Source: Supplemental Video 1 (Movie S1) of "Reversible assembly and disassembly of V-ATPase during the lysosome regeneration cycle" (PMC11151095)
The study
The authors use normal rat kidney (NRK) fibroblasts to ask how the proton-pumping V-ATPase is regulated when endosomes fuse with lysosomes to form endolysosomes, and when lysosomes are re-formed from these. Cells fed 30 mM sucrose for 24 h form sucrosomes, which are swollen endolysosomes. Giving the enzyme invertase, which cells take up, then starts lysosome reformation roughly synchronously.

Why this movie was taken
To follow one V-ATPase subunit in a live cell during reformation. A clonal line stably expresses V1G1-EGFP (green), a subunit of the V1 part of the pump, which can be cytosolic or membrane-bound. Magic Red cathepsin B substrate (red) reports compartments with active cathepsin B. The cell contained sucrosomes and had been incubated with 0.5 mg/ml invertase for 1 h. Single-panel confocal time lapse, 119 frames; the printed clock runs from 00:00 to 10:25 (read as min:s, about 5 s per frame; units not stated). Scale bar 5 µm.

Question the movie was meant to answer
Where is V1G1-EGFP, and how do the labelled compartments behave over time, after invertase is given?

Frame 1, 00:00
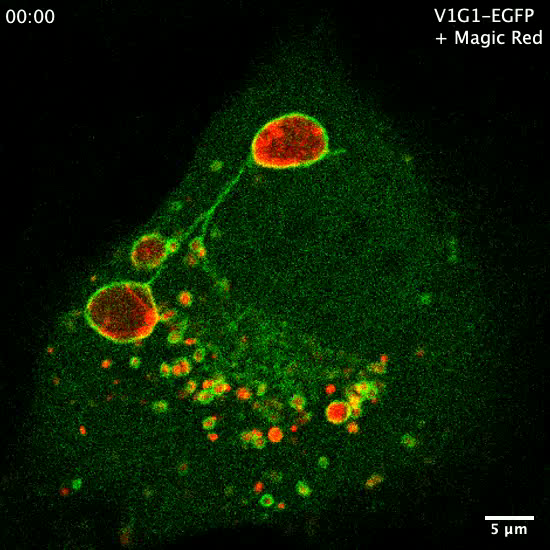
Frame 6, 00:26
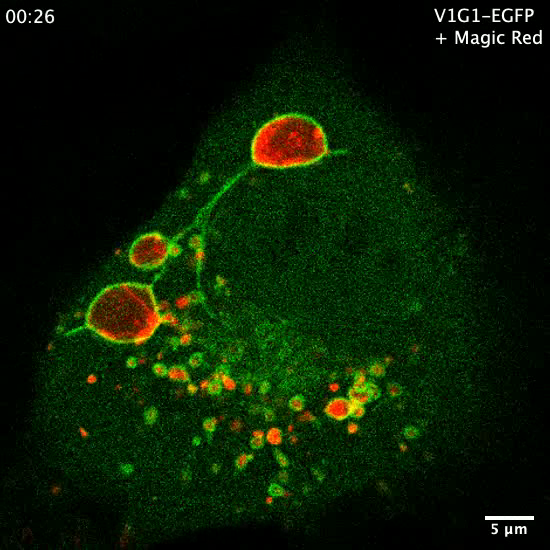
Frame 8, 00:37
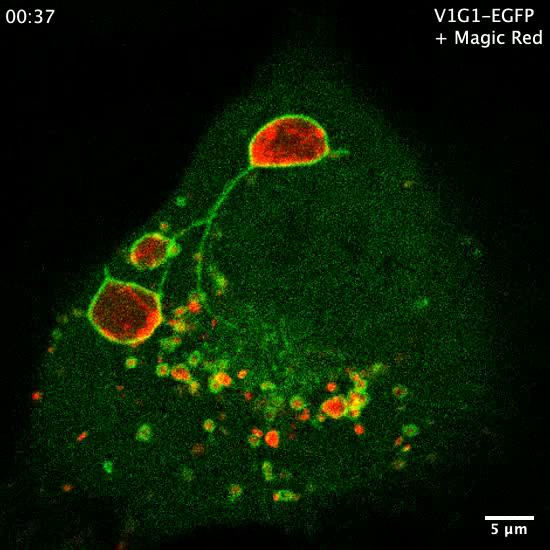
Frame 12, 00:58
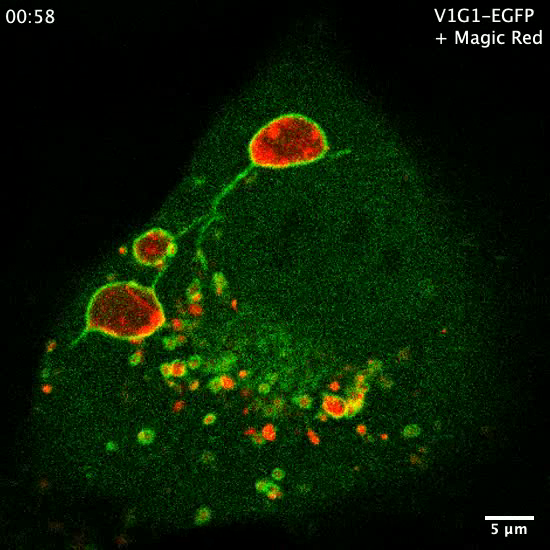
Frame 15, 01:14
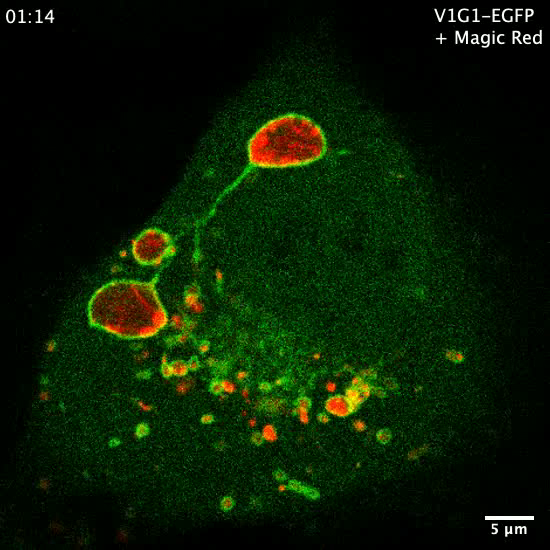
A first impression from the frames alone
Diffuse V1G1-EGFP also fills the nucleus, so much of the 'cytosolic V1' signal may be free subunit. Seen: the nuclear area carries a diffuse V1G1 haze close to that of nearby cytosol, with darker spots resembling nucleoli, which argues that the optical section passes through nucleoplasm. Known: V1G1 is a small protein, so its EGFP fusion could pass nuclear pores, whereas a complete V1 sector of several hundred kDa should not pass passively. Inference: much of the diffuse pool may be unincorporated V1G1-EGFP, or an E-G pair, rather than dockable V1. A large free pool would also hide a small rise from V1 released by rims, so the steady cytosol is weak evidence against release. Out-of-focus cytoplasm could supply part of the nuclear signal.

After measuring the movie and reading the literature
Pump-subunit reporter also fills one cell's nucleus
In the one cell that could be measured, the green tag on a small part of the lysosomal proton pump glows in the nucleus about as strongly as in the cytosol, so part of the diffuse glow is probably loose surplus subunit, though the size of the glowing molecule was not tested.

The test that would settle the interpretation, the size or mobility of the diffuse molecule, cannot be done on this movie. What can be said is narrower.

In the single cell with a definable nucleus (1 of 1), V1G1-EGFP is not excluded from it. Nucleoplasm reads 44.6 against 40.4 for organelle-poor cytosol, a ratio of 1.105, above 1 in 119/119 frames. Beside the nucleus on the left it is only 1.03, above 1 in 84/119 frames, so 'about equal' is safest; thin peripheral cytosol may inflate the rest. Three nucleoli sit at 0.74 of their surroundings, while the same mask moved elsewhere gives 0.98-1.00. That favours true nucleoplasm over blur. Sucrosome lumens and nucleoli still read 26-32, so a blur floor exists, and the faint red channel shows the same nuclear pattern, so minor crosstalk or autofluorescence is not excluded.

I cannot claim a measured repeat. The likely nucleus in Movie S4 is by eye, and my box for a nucleolus there did not come out clearly darker. Stills in Fig 2A and S1G show the haze and Voa3-EGFP in Fig 2B does not, but with unmatched display.

The supplement makes the reader's inference more plausible than the movie does. The clone carries 7.1 times endogenous V1G1, although the text says 'mild', and 85% of the tag is soluble. If the V1 pool is unchanged, about one tagged subunit in eight can be in V1. High-speed supernatant does not tell intact V1 from loose subunit, and co-immunoprecipitation shows that tag enters V1 but not how much. Human G1 is unstable alone and stable with E, so an E-G pair is a candidate; clipped EGFP is also open, because the lysate blot is cropped above its size.

Several results go the other way. Fifteen per cent of a seven-fold tag on membranes would equal a whole endogenous pool, so the V1 pool may be enlarged or the fold overstated. V1B2 is mostly cytosolic in other cells, so a real V1 pool exists. Membrane V1G1-EGFP changes in parallel with endogenous V1A1, so the paper's recruitment result is not threatened.

That a steady cytosol says little about release is fair: the visible membrane excess fell about 12%, which would raise the cytosol by about 3%. This would hold even if all diffuse signal were V1.

The result is an ordinary reporter caveat, visible in the published still and not discussed in the passages I read. Fig 1, 3, 6, 7 and the S3-S6 images were not opened.

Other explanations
1. Out-of-focus cytoplasm over a dark nucleus. For: lumens and nucleoli read 26-32, so a floor exists; thin peripheral cytosol may lower the comparison region, and the nearest left region gives only 1.03. Against: it would not easily draw sharp dark nucleoli. About 10% as main cause.
2. Autofluorescence, crosstalk or display scaling. For: faint red shows the same nuclear pattern and there is no untagged control. Against: red-rich lumens are dark in green; Voa3-EGFP nuclei are dark by eye, display unmatched. About 5%.
3. EGFP clipped from V1G1. For: it would look identical; the lysate blot is cropped at 35 kDa and probed with anti-V1G1, so 27 kDa EGFP is not visible, and the 25-55 kDa blot is a membrane pellet. Against: strong full-length band. About 15% as major contributor.
4. Nucleus holds surplus while most cytosolic signal is true V1. For: V1B2 shows a large cytosolic V1 pool in other cells; V1 pool may be enlarged here. Against: nucleus about equal to cytosol. About 20%.
5. Intact V1 in the nucleus or regulated import of V1G1. No direct evidence found. About 3%.
(Rivals 3 and 4 can overlap with the best reading.)

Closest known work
Nearest opened paper: PMC11151095 (source, passages and figures). Same images, over-expression table and soluble fraction; it treats the diffuse pool as cytosolic V1 subunit. Left as new: only the nuclear measurement in one cell and the caveat drawn from it.
PMC9385660 (opened, passages): V1B2-mNeonGreen mostly diffuse cytosolic in MEFs, V1 bound to TRiC; supports a real cytosolic V1 pool, so partly against this reading.
PMC3569449 (opened, passages): human E1 and G1 unstable alone, stable as a pair in vitro; supports the E-G version and is against free G.
PMC13534531 (opened, passages): V1B2 diffuse throughout cytosol; no nuclear or V1G1 result in passages read.
PMC7907067 (opened, passages): V1G1 over-expression; no nuclear result in passages read.
PMC9437005 (abstract opening only, not opened): size-dependent passage through pores.

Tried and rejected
Blur as main cause: judged unlikely, not excluded. Magic Red bleed: rejected by dark green lumens, though faint shared red signal remains. Movie S4 as a repeat: my dark-spot box failed to confirm a nucleolus, so the repeat is withdrawn. Voa3 half of S4 as matched negative: rejected, gain and expression differ. Movie S4 for diffusion of the soluble pool: rejected, frames are about 15 s apart. Co-IP as a measure of assembled fraction: rejected, it shows incorporation only. Searches for nuclear ATP6V1G1 found nothing direct.

